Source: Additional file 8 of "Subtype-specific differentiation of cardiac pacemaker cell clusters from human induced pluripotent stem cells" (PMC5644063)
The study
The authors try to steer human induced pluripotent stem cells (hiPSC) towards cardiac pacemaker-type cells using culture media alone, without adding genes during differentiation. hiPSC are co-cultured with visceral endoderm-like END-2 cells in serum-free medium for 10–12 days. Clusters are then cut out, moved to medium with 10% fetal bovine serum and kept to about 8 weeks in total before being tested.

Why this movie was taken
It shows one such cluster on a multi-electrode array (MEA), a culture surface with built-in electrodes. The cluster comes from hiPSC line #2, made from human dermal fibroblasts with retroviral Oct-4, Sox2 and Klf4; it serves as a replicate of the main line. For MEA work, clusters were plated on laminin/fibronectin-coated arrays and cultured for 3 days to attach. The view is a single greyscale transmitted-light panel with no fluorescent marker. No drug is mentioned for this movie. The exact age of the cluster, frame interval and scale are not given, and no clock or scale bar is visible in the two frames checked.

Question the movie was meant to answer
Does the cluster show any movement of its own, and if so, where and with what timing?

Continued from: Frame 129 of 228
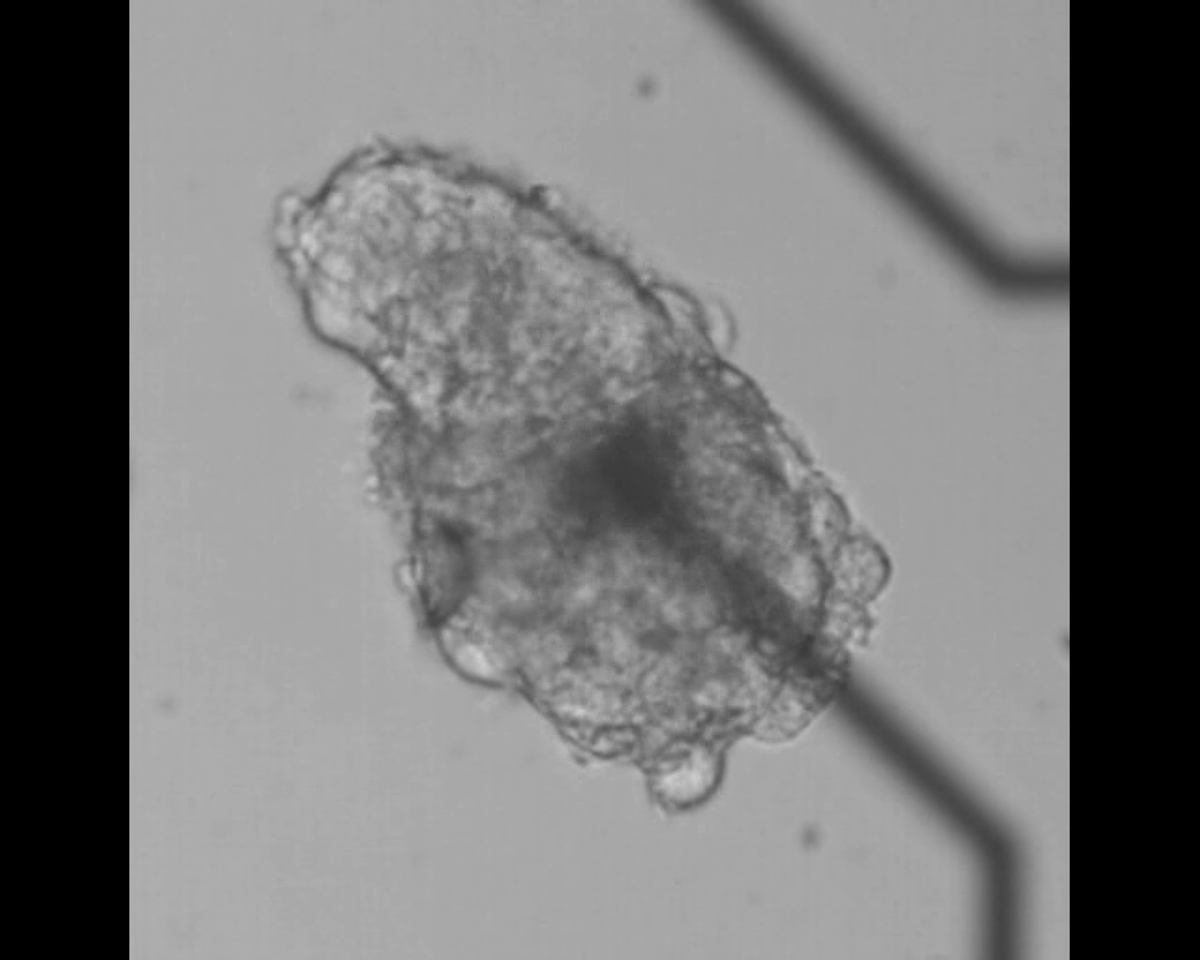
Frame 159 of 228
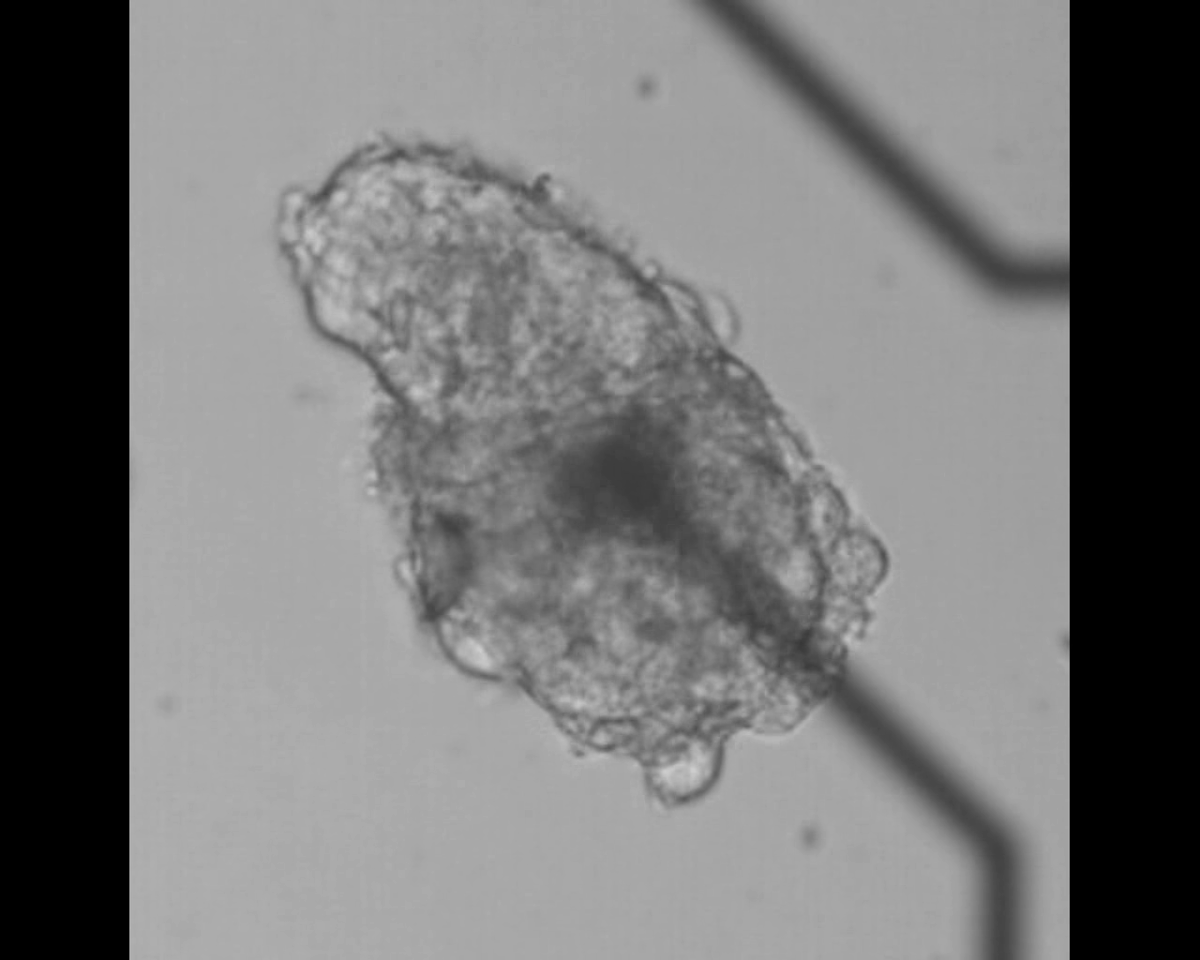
The cluster is at rest at frame 159, having recoiled from the beat at 128–129 and beaten twice more. It lengthens at 138–140 and is back to rest by about 143. The next beat is just beginning at 148, and by 149 its contractile cells have probably shortened, as the free-end vesicles are pushed outward. It is about halfway back by 151, probably as cytosolic calcium falls, nearly at rest by 153, and then holds still through 159. Compared with 129, the vesicle-bearing flank of the smaller lobe sits further out and the notched flank sits further in, so that lobe has swung back as a whole. The pull does not encircle it; only the waist widens appreciably.

The onsets at 42–43 and 147–148 lie about 106 frames apart and enclose ten cycles, every one of them visible, averaging 10.6 frames. Such regularity favours one stable pacemaker source. The next beat is due about now.

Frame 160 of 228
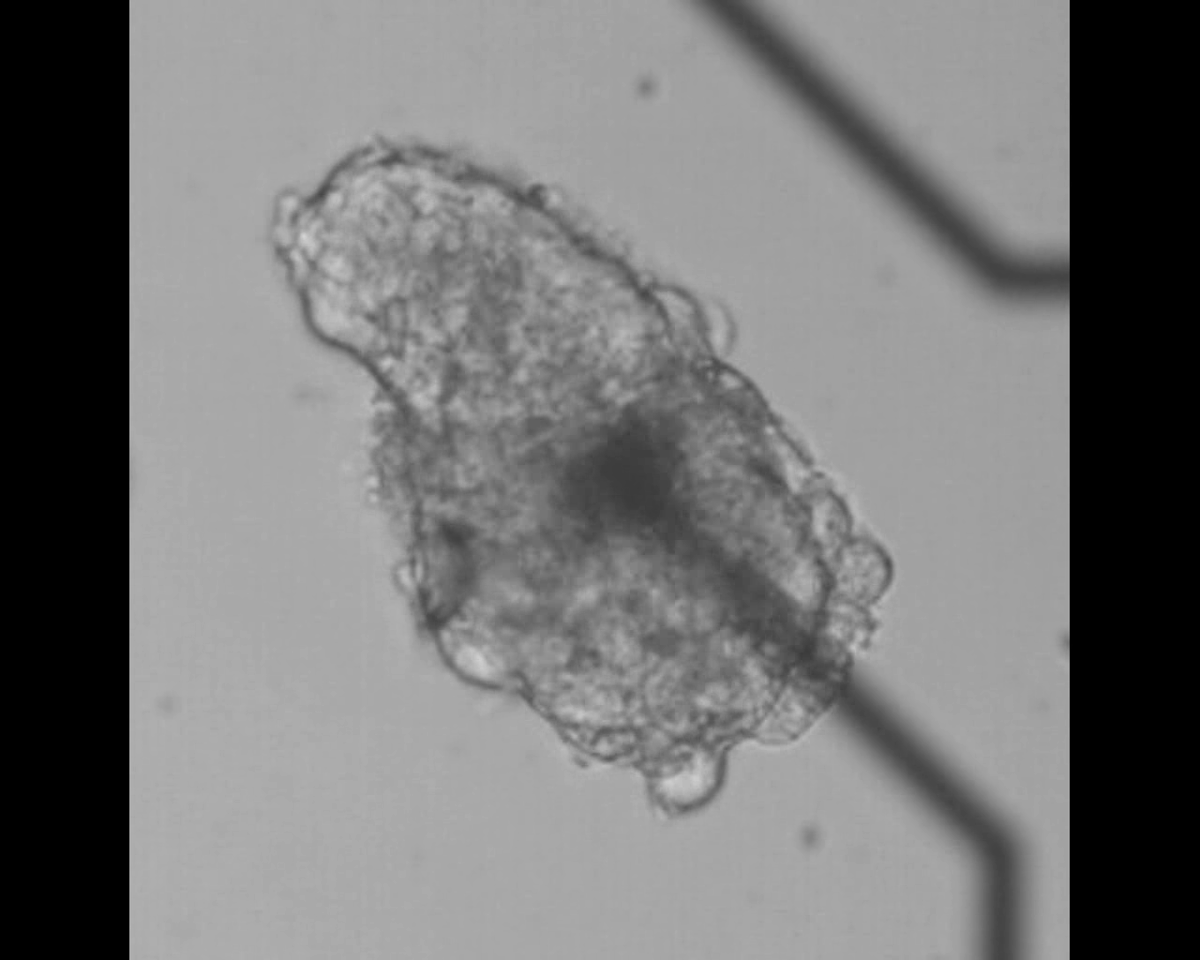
The cluster beats on schedule: within one frame step its contractile cells probably shorten across the waist and push the larger lobe lengthwise. The vesicle-bearing flank draws inward near the waist, while the smaller lobe and its tip swing sideways toward the notched side. The free-end vesicles and the tissue beside the fixed electrode move away from the waist. Part of the waist crease fades again as the cluster lengthens.

The thin-walled vesicles on the vesicle-bearing flank ride with the tissue edge beneath them, moving more than the flank nearer the tip and less than the edge at the waist. They are probably passive, non-contractile structures, but they are firmly attached. The notched flank moves outward almost as far as the other moves inward, so the lobe is displaced much more than it is squeezed.

This onset comes about 11 frames after the one at 147–148, matching the earlier cycle. A stable pacemaker drive is the likely explanation, but both lobes begin to move within one step, leaving its location unresolved.

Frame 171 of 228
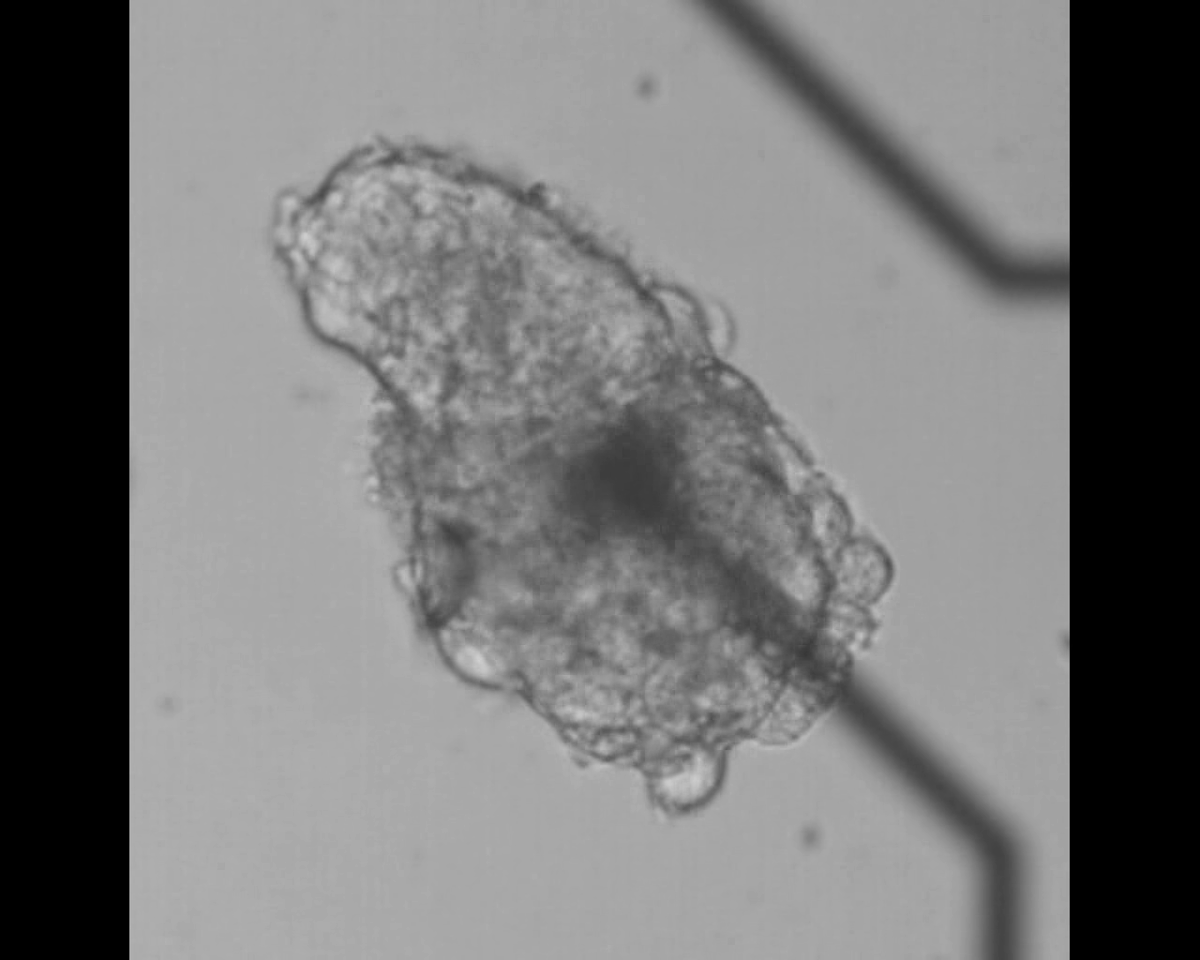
The cluster completes another full cycle: it recoils from the beat at frame 160, rests, and contracts again by 171. By 162 the free-end vesicles and the tissue beside the electrode have drawn most of the way back toward the waist, and they settle within a frame or two and stay put through 169. At 170 the free-end vesicles and nearby tissue are moving outward again, and by 171 the outline nearly matches frame 160.

This matching deformation suggests that a similar set of contractile cells is recruited in each beat. It also suggests that the pause is long enough for calcium channels to recover and the sarcoplasmic reticulum to refill, although neither is measured here.

The onset between 169 and 170 comes 10–11 frames after the last, so the three onsets since 147–148 are spaced 10–11 frames apart. That favours one steady pacemaker drive reaching well-coupled tissue. Both lobes begin to move within the same step, so the drive's location remains unresolved.

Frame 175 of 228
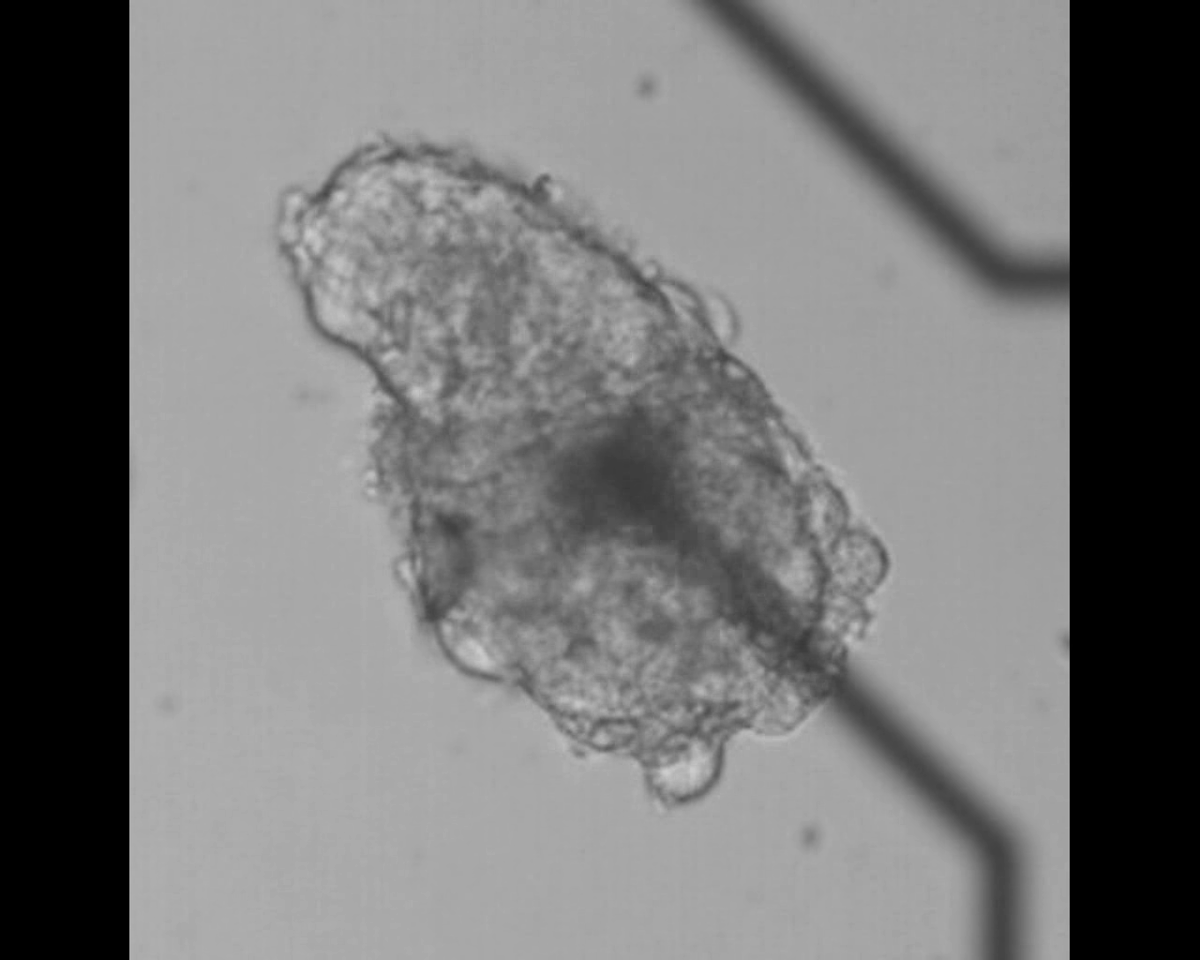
The cluster relaxes from the beat that began at 169–170, probably as cytosolic calcium falls and cross-bridges detach, letting the deformed tissue recoil. About two thirds of the return occurs by frame 172, when the free-end vesicles and the tissue around the electrode draw back toward the waist. Most of the remainder follows by 173, and little moves through 175. This sequence of a fast recoil with a short tail resembles the relaxation at 98–101, so the recovery phase also repeats from beat to beat. In hiPSC-cardiomyocyte sheets, relaxation likewise has a fast and a slow phase, which the authors relate to calcium removal by SERCA and the sodium–calcium exchanger [PMC7511828].

The smaller lobe swings back from its notched side, its slit-like gap and thin-walled vesicles moving with it, and the waist widens slightly. At 172 this lobe is still well over half displaced, so it recovers a little later than the free end, as a passively dragged or more slowly relaxing part would. There is no late second contraction. At the current rhythm, the next beat would be due around frames 180–182.

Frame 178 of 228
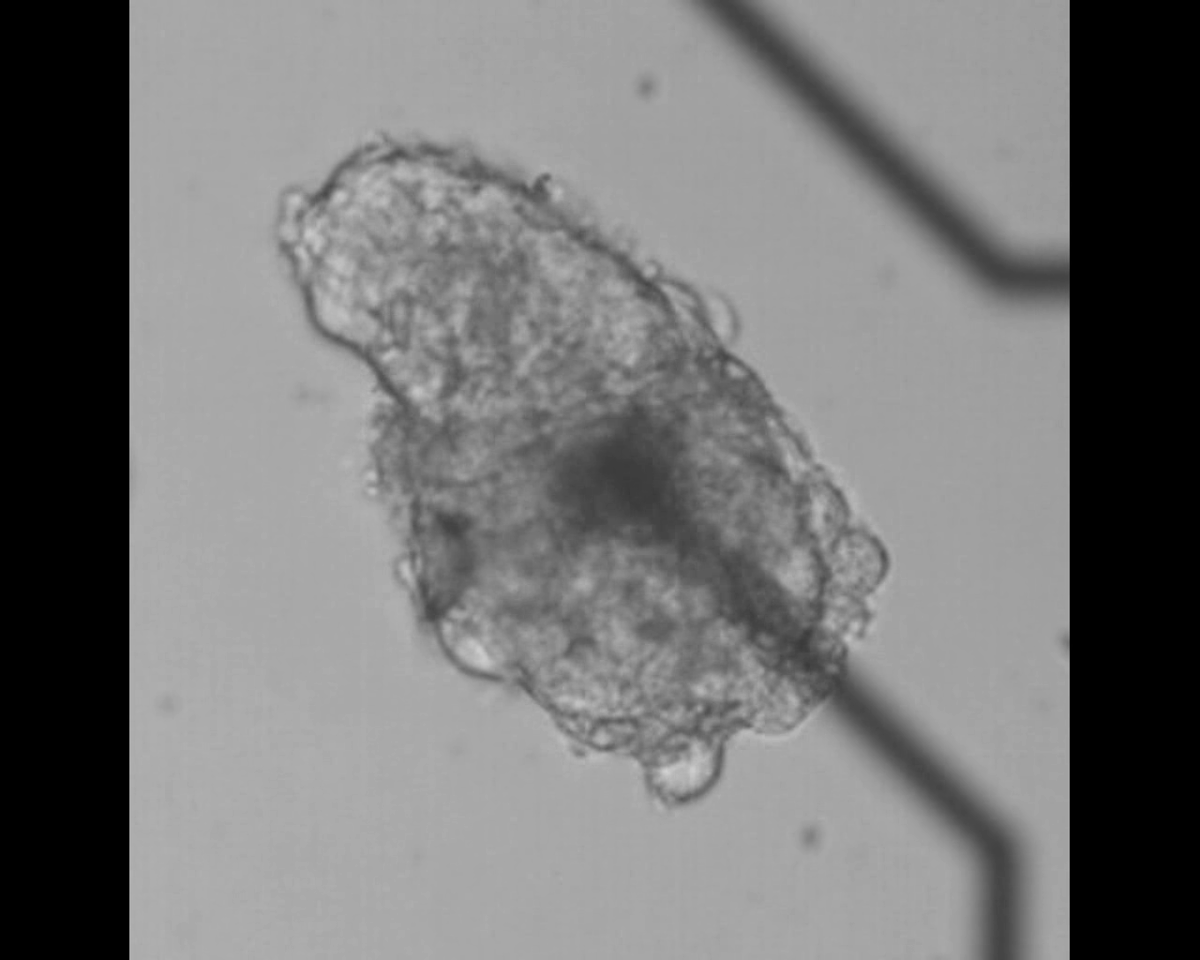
The cluster rests between beats, with no visible contraction in either lobe. From frame 175 to 178, the free-end vesicles, the waist crease, the smaller lobe's slit-like gap and the tissue beside the electrode hold their positions, with no movement beyond flicker. The small remainder of relaxation seen by 173 was therefore the end of recovery, and tissue elasticity and attachment now probably hold this shape with little active sarcomere force.

The pause is also free of local twitches, which argues against a second, uncoupled group of contractile cells large enough to move the tissue. It cannot exclude weakly contractile pacemaker-type cells, whose diastolic depolarisation would be invisible here.

The last beat began at 169–171, so only 7–9 frames have passed. This quiet is expected in a cycle of about 11 frames, and the beat due around 180–182 is not yet late.

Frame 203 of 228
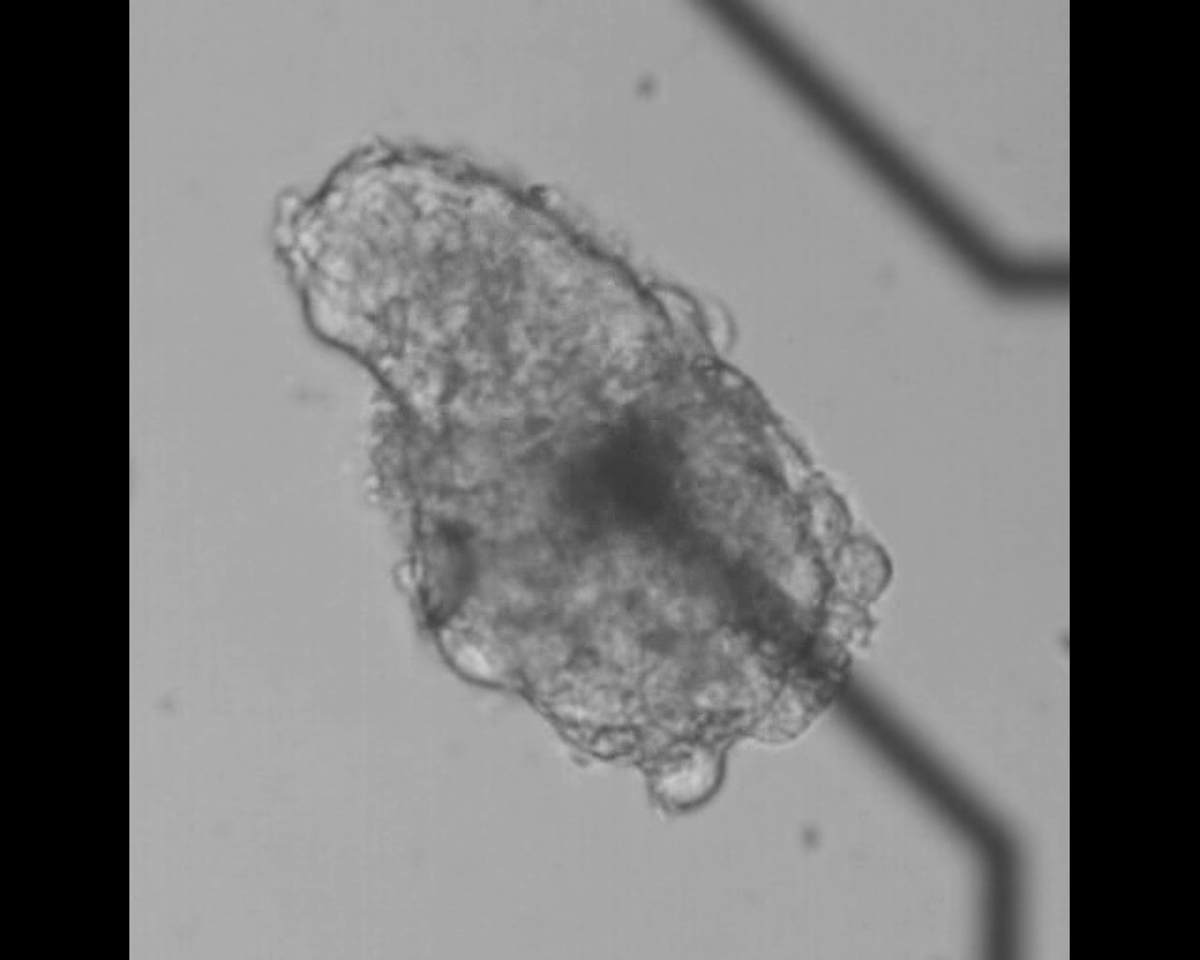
The cluster keeps beating at its established pace, with two full beats and the start of a third. It is just starting to lengthen at frame 180 and is contracted at 181–182, as the rhythm predicted. It is contracted again at 191–193, has recoiled by about 195, rests through 201 and is contracted once more at 202–203. The rest shape at 195–200 matches frame 178, so further beats caused no visible creep, detachment or sustained contracture.

At 203 the free-end vesicles are pushed outward and the waist crease has partly faded. The vesicle-bearing flank is drawn inward at the waist and carries its thin-walled vesicles with it. The notched flank has moved outward, so the smaller lobe has again swung sideways and is not squeezed from both sides.

The onsets at 179–181, 190–191 and 201–202 continue the spacing of 10–11 frames. Counting from frame 43, fifteen cycles average about 10.6 frames, so the pacemaker drive has not slowed. The place where each beat starts is still unresolved.

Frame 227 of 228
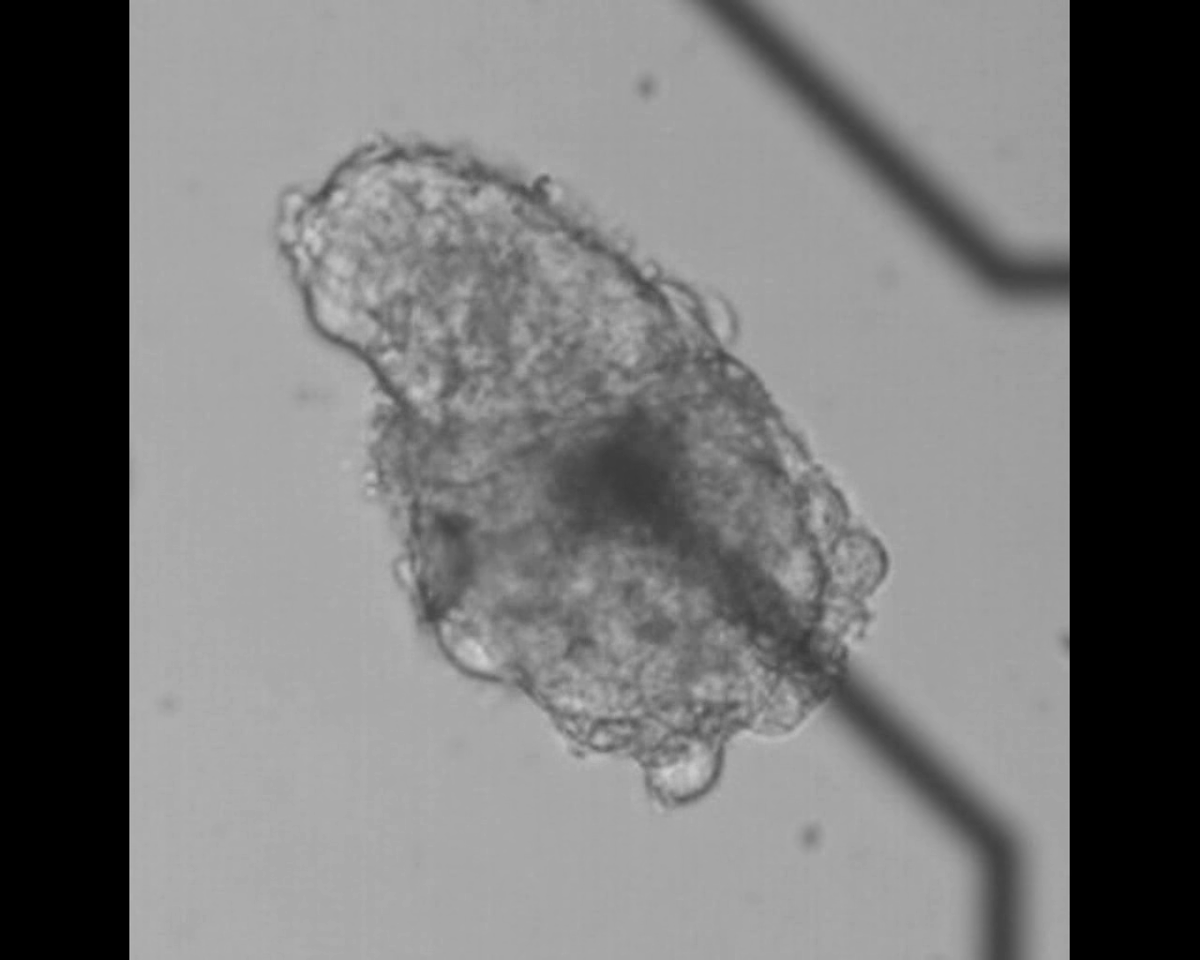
The cluster ends the movie relaxed after two more beats, so its contractile machinery is still being switched on and off at the established pace. It recoils from the beat at 203, lengthens again at 212–214, and rests from 216 through 221. The last beat is just starting at 222, and by 223–224 its free-end vesicles and the tissue beside the fixed electrode are fully pushed outward. They are partway back by 225 and almost fully recoiled by 226–227, probably as cytosolic calcium falls and cross-bridges detach. Compared with 203, the smaller lobe has swung back from its notched side and the waist crease is clearer again.

The onsets at 201–202, 211–212 and 221–223 are 10–11 frames apart. Counting from frame 43, seventeen cycles average about 10.6 frames, with no visible slowing or fatigue.

The cluster therefore moves spontaneously and rhythmically, with both lobes taking part in every beat. A stable, well-coupled pacemaker drive is probable, but motion cannot locate it or distinguish node-like cells from other self-beating immature cardiomyocytes.

